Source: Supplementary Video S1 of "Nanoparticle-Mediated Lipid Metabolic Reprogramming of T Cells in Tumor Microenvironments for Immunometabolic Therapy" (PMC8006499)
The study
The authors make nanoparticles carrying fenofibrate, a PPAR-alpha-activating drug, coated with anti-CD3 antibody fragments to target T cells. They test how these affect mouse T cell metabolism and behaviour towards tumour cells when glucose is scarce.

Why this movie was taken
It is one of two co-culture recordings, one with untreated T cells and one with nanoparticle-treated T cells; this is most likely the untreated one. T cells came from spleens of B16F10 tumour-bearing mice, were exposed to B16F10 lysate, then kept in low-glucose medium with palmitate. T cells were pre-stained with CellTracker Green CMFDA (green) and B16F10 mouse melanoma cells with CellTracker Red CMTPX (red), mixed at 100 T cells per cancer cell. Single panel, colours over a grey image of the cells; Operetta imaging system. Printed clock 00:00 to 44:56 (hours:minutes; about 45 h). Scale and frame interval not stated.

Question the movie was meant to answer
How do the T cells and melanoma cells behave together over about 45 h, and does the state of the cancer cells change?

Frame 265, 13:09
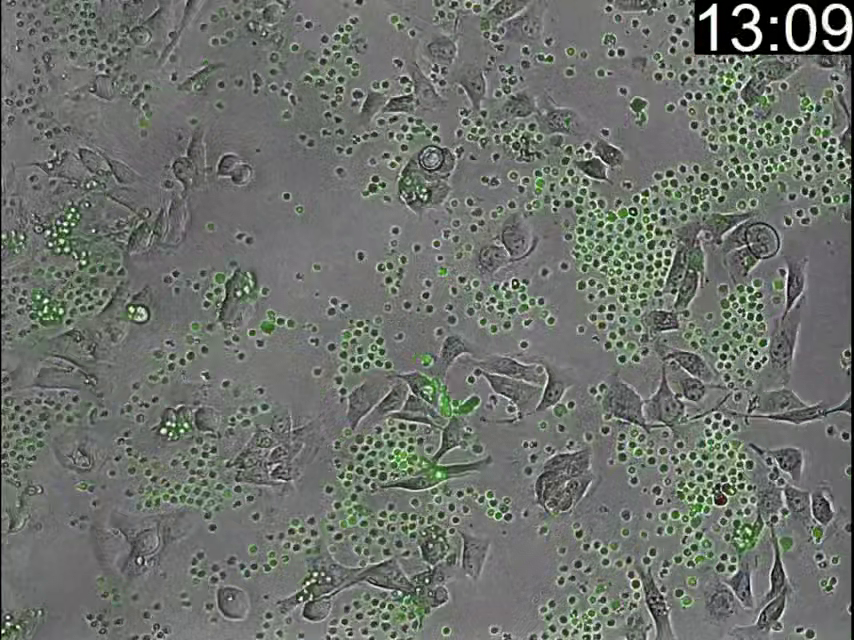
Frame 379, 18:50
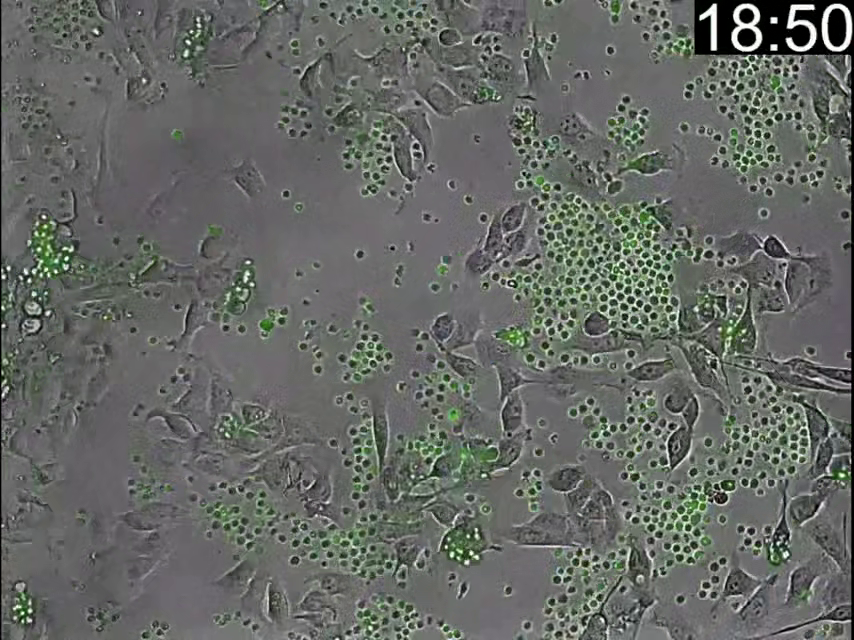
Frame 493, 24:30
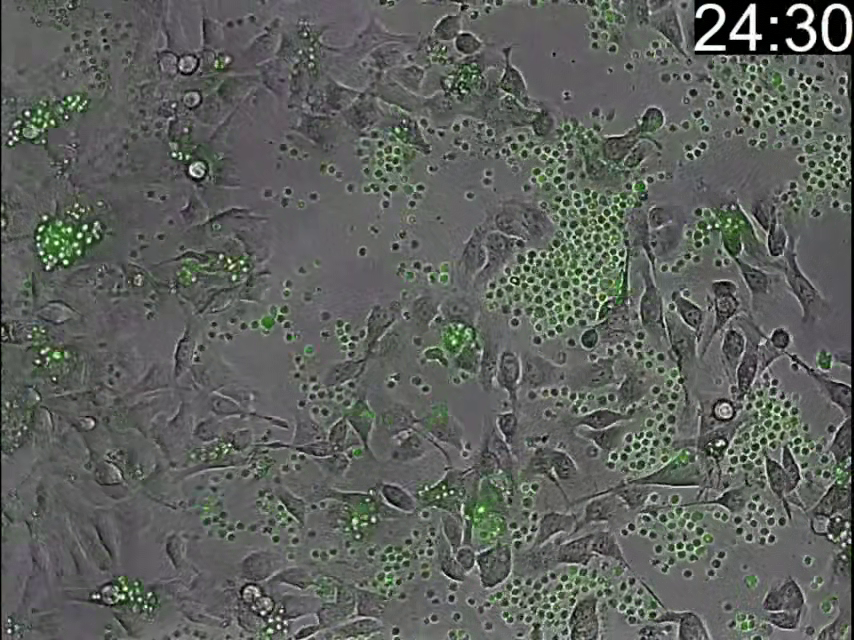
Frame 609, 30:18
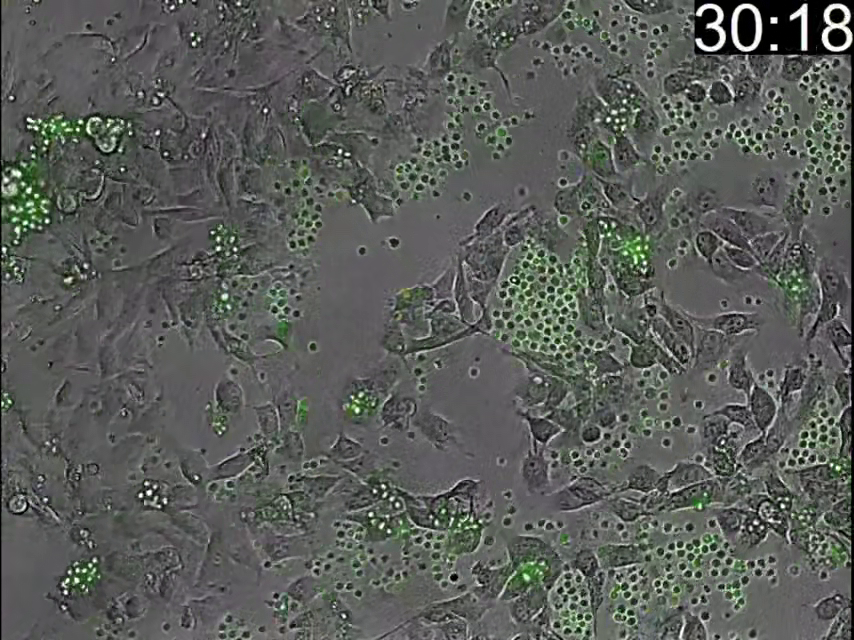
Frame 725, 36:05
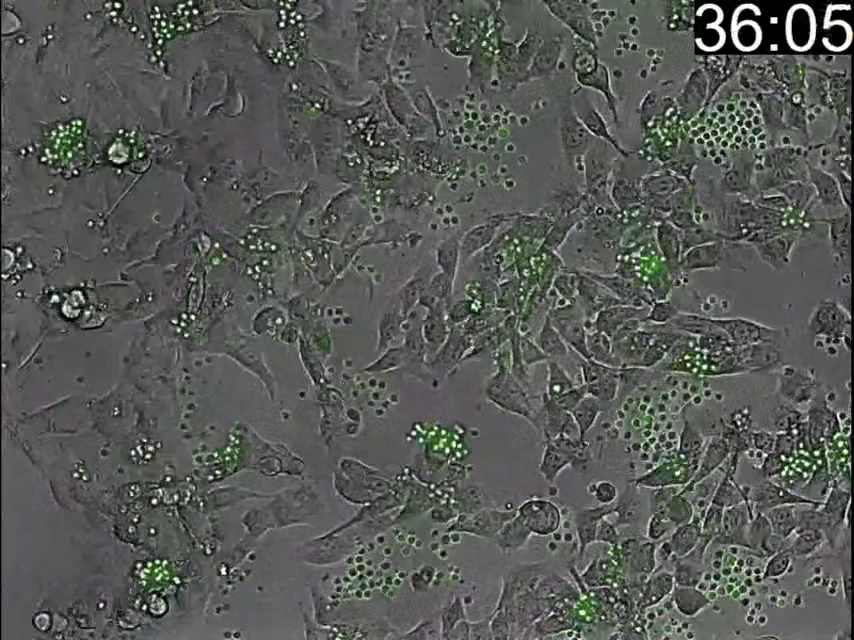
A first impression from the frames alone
Granule-rich cells border T cell rafts before the rafts vanish and granules take their place. Seen: a cell or group loaded with CMFDA-positive granules lies at the edge of each raft while its T cells are still small, round and packed. The round outlines then dwindle, and granules mass over or beside the site. In the third case the loaded group sits just above the raft at 36:05 and against it by 38:28, and the raft is almost gone by 41:04. Known: phagocytes clear apoptotic lymphocytes, and some tumour cells can engulf other cells. Inference: these cells graze on T cells, so part of the T cell loss may be active removal rather than passive decline. The background does not mention this. Overcrawling, dispersal, or T cell death first with later scavenging remain possible, and at least one raft at lower left of centre is lost by 44:56 with no conspicuous loaded cell.

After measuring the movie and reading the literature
T cell sheets vanish where large cells spread
Flat sheets of T cells on the dish are lost over hours mostly where ground comes to look like large spreading cells, and clusters of bright green dots sit beside some of them, but this movie cannot show whether those dots are T cells that were eaten or T cells that were pushed up into heaps.

In the untreated co-culture, T cells lie in flat packed rafts while large adherent cells multiply and spread. The first reader saw granule-rich cells at raft edges before rafts vanished and suggested grazing.

What cannot be tested comes first. The movie has no depth information, membrane dye or death dye, so it cannot show whether T cells are inside the large cells, or were alive. A test for T cells flipping in place to bright dots came out against that idea (153 hits, 240 expected).

The placement is real: bright dot clusters border 3 of 3 named rafts while their T cells are still dark, round and packed. Replacement is clear in only 2 of 5 rafts counted, and 1 of 3 named ones. In raft 2 dark cells fall from 115 to 29 and dots rise from 9 to 47; rafts 1 and 3 show no lasting net gain.

What takes the ground? In 101 of 138 tiles that lost over 40% of their T cells in about an hour, texture like that of large cells grew more than bare ground; in stable tiles it was 425 of 815, about chance. With loaded neighbours it was 28 of 30; with none, only 30 of 58. So spreading of large cells goes with loss, especially beside dot clusters, while dispersal may explain much of the rest. Starting coverage itself barely predicts loss.

Loss is faster beside loaded cells (0.26 against 0.14, 40 and 78 blocks). This fits grazing, but also mobile cells that carry T cells and push into rafts. Also, 108 of 138 large-loss tiles had few or no dots nearby.

The dots are ambiguous. Their spacing (7.8-8.1 px) is near T cell diameter (8.4 px), and multicellular clumps in the treated movie give the same dot width. But they are closer together than raft cells (9.2-9.5 px) and narrower than bright bodies at frame 1, and big-loss tiles gain few dots. I infer displacement by large cells (55%), with heaped T cells as the likelier dots (40%) and uptake a real possibility (30%).

The sequence was not repeated in the one other movie, where a sheet stayed packed beside clumps for about 16 h, with differently treated T cells. Loaded-cell identity is open: red label is gone by about 5 h and splenocyte purification for this assay is not stated.

Fig. 7g shows the rafts and dots without comment. If uptake occurs, it is known in kind: a review reports metastatic melanoma cells cannibalising live lymphocytes. Z-stacks with a membrane dye would decide.

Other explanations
1. Uptake of T cells, live or dying, by the large cells: about 30% as a real contributor. For: dot clusters sit compactly on or in large cells; loss is faster beside them (0.26 against 0.14); 28 of 30 large-loss tiles with loaded neighbours fill with texture; dots are smaller and closer than raft cells; melanoma cannibalism of lymphocytes is known. Against: 0 engulfment events resolved in the crops examined; 108 of 138 large-loss tiles have 2 or fewer dots nearby; 2 of 3 named rafts gain no dots. Internalisation test not runnable.
2. T cells die first, condensed bodies gathered or scavenged: about 20% as main route, overlapping with 1. For: bright, small dots; the paper studies poor T cell survival in low glucose. Against: raft cells stay round and packed until shortly before loss. No death dye.
3. Loaded cells are splenic phagocytes carried over: about 15%, overlapping. For: splenocyte source; purification not stated for this assay. Against: no label identifies any.
4. Dispersal or drift of rafts: about 15%, likely for part of the loss. For: 28 of 58 unloaded large-loss tiles do not fill with texture more than bare ground. Against: packed rafts otherwise hold for hours.
5. Pure imaging artefact: under 5%. Raft loss is local and plain by eye.

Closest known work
Nearest opened: PMC6901391, a review reporting that metastatic melanoma cells co-cultured with live lymphocytes cannibalise them at high rates and survive starvation (citing Lugini 2006; original not opened). Same: melanoma, lymphocytes, scarce nutrients. Differs: here uptake is not shown. Left as new: only that T cell sheets are lost faster beside dot-loaded cells in one movie of mouse B16F10, cause untested.
PMC3824662 (opened): killer cells dying inside tumour cells, with confocal and time-lapse imaging; other cell lines.
PMC9489212 (opened): B16F10 meeting reactive T cells forms tumour-in-tumour structures; the inner cell is a tumour cell.
PMC10544585 (opened): cell-in-cell review; no relevant passage returned.
PMC8534218 (abstract only): cell-in-cell look-alikes.

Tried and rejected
Laplacian-peak counts: dropped, counted tumour texture as cells. In-place flip test: came out against lifting (153 against 240 expected), and the reverse flip likewise (135 against 222); weak because cells move between images and detectors exclude close neighbours. A brief brightening of raft cells at frame 847, reversed by 853, was dropped as evidence: field counts are flat and compression blocks cover the spot. Starting coverage as predictor of loss: nearly none (rho 0.07). Total green per raft: not used, because dye fades and both uptake and heaping conserve it. Overlapping tiles are not independent, so comparisons were repeated by block. Loaded neighbours in the top coverage third later than frame 600: 0.32 against 0.17, 20 blocks each, p = 0.04.

